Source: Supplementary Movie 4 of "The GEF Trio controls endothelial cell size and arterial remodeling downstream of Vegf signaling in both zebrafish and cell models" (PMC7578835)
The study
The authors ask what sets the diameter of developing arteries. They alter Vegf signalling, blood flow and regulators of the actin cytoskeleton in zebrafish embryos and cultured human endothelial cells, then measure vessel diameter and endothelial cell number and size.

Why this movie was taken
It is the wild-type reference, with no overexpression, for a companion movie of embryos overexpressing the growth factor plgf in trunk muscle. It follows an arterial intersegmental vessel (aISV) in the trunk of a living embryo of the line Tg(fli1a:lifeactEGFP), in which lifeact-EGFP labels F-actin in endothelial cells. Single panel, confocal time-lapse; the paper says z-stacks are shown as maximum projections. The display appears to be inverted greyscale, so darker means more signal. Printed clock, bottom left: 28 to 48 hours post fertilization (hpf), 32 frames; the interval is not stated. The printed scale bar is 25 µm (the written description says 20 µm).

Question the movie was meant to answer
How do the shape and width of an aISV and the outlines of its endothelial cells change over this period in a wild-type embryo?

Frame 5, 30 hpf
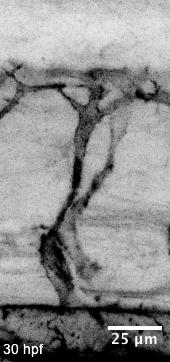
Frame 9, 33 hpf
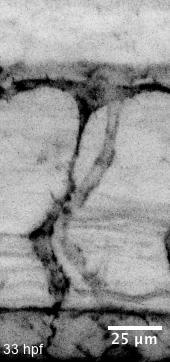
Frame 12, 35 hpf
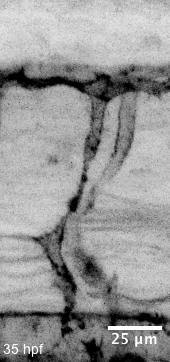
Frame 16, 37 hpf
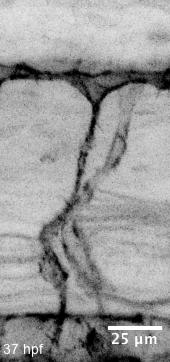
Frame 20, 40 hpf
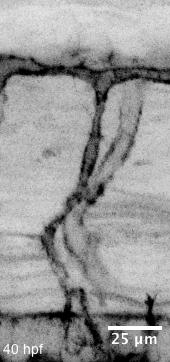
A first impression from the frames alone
A compact F-actin knot travels up the stalk just behind the shrinking wide segment. The dense knot lies near the crossing at 35 hpf and appears progressively nearer the DLAV in each following frame, over roughly 40 µm in about three hours, as the pale segment above it shortens. The near-steady movement suggests one structure: a withdrawing cell rear, a moving cell-cell contact, or a contractile ring squeezing a lumen upward. A contraction front emptying a vessel would be unusual. Identity across frames is inferred because the interval is about 40 minutes.

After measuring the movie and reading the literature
Actin-rich knot climbs a remodelling zebrafish vessel
In one vessel of one normal zebrafish embryo, a small actin-rich clump climbs about 45 µm in about three hours while the vessel's wide top part shrinks, perhaps because a vessel-lining cell is moving up while this supposed artery is rebuilt into a vein.

What can be claimed is one event in one wild-type vessel. Its cause is untested: the movie has no nuclear, junction or myosin label, and no second wild-type time-lapse exists to test repetition.

The observation is real. A compact F-actin spot lies near the crossing of two vessels at frame 11 (y=211 px) and is at 203, 177, 147 and 131 px in frames 12-15. It then merges with the dark funnel below the dorsal vessel. With 54 px for 25 µm it climbs about 46 µm between frames 12 and 17, at roughly 14-17 µm/h. Drift is only a few pixels. Ordered motion this strong is rare when frame order is shuffled (p=0.01-0.02 across settings), though the test followed the sighting. Extra beads in frame 12 and a second blob in frame 14 keep identity from being certain.

One detail needs correcting. The wide upper segment shortens, but the knot is 20-22 µm below it in frames 12-13 and still about 9-10 µm below in frame 15. A ring squeezing a lumen upward should touch that lumen, so this reading is poorly supported. A darker tail below the knot is clear in frames 13-14, weak in 15 and absent in 12. I favour a cell body, or its actin-rich front, moving up the stalk (about 50%); the upper cell's beaded rear is the main rival (about 20%).

The setting matters. The old aortic foot thins as an actin-rich process meets it in frames 17-24, and a broad tube crosses the aortic roof obliquely in frames 25-32. I infer that this vessel, labelled an artery, is becoming a vein. Neither flow nor the vein is shown, and my attempt to time the change by a profile failed. Processes already lie beside the foot in frames 12-15, so I do not claim the knot comes before venous contact.

This fits published work. Cells of future venous ISVs move dorsally, even before venous connection (PMC6737902), and ISV cells move into the dorsal vessel (PMC6294260). What remains as possibly new is only the compact actin spot.

The contralateral vessel gives no track (p=0.97), and the plgf vessel shows no knot by eye. However, that movie has a downward score of 2.39, above the 2.20 here, so the score does not identify knots by itself. An earlier climb seen by eye failed the same test.

The paper uses this movie for cell number and size. Figs 4 and 8 and Supp. Fig. 6 do not show the event. The possible vein conversion in an arterial reference movie deserves a check.

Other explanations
1. Withdrawing rear of the upper cell, about 20%. For: the wide segment shortens at the same time, and in f12 the thread between them still carries beads. Against: 20-22 µm separation in f12-f13, closing later. A long beaded tail would still fit.
2. Moving cell-cell contact or shrinking junction ring, about 13% alone. For: PMC8318303 reports F-actin moving with junctions over hours during stenosis. Against: no ring is resolved; no junction marker, so not tested.
3. Separate clusters appearing at successive heights, about 10%. For: extra beads in f12 and a second similar blob in f14. Against: ordered motion is rare in shuffled frames, p=0.01-0.02.
4. Contractile ring squeezing a lumen upward, about 4%. Against: the wide part does not abut the knot and retreats ahead of it; the stalk is thin on both sides. Myosin not tested.
5. Drift, focus or bleaching, <1%.
Remainder, about 2%: other, including mitosis.

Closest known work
Nearest: PMC6737902 (opened). Same: cells in primary ISVs fated to be veins move dorsally before and during secondary sprout connection; lumen collapse and DA disconnection. Differs: nuclei, Golgi and PECAM tracked; no F-actin knot in the passages read. Left as new: only the compact F-actin accumulation and its travel, in one vessel.
PMC6294260 (opened): lifeact-labelled arterial cells migrate in venous ISVs and into the DLAV, not in arterial ISVs. Differs: after venous flow starts; no compact knot mentioned in what was read; its movies were not viewed and could show one.
PMC8318303 (opened): F-actin retracts with junctions over hours in caudal vein pruning; different vessel.
PMC3795766 (opened): lumen collapse and multicellular-to-unicellular change in eye vessel pruning; no actin hits.
PMC11564304 (opened): local pulsatile junction constrictions in the DLAV; not a 45 µm travel.
PMC12848307, PMC6240100, PMC6119192: search results only, not opened.

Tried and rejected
Drift: only a few px vertically. Chance: shuffled-frame tests, p=0.01-0.02; a first raw-score version gave 0 of 200 but used a window chosen after seeing the event.
Contralateral vessel: best upward 1.52, p=0.97.
plgf movie: upward best 2.13 at f34, p=0.07, and downward 2.39, larger than the main event's 2.20. These are not knots by eye (wide tube with shifting cell outlines), so the score is not specific and absence in that movie rests on appearance.
Earlier climb in f5-f9: seen by eye, not above shuffled movies; dropped as support.
Profile above the DA roof to time the loss of the old foot: not discriminating; dropped.
Claim that the knot precedes sprout contact: withdrawn.
Ring pushing a lumen: poorly supported because of the gap.

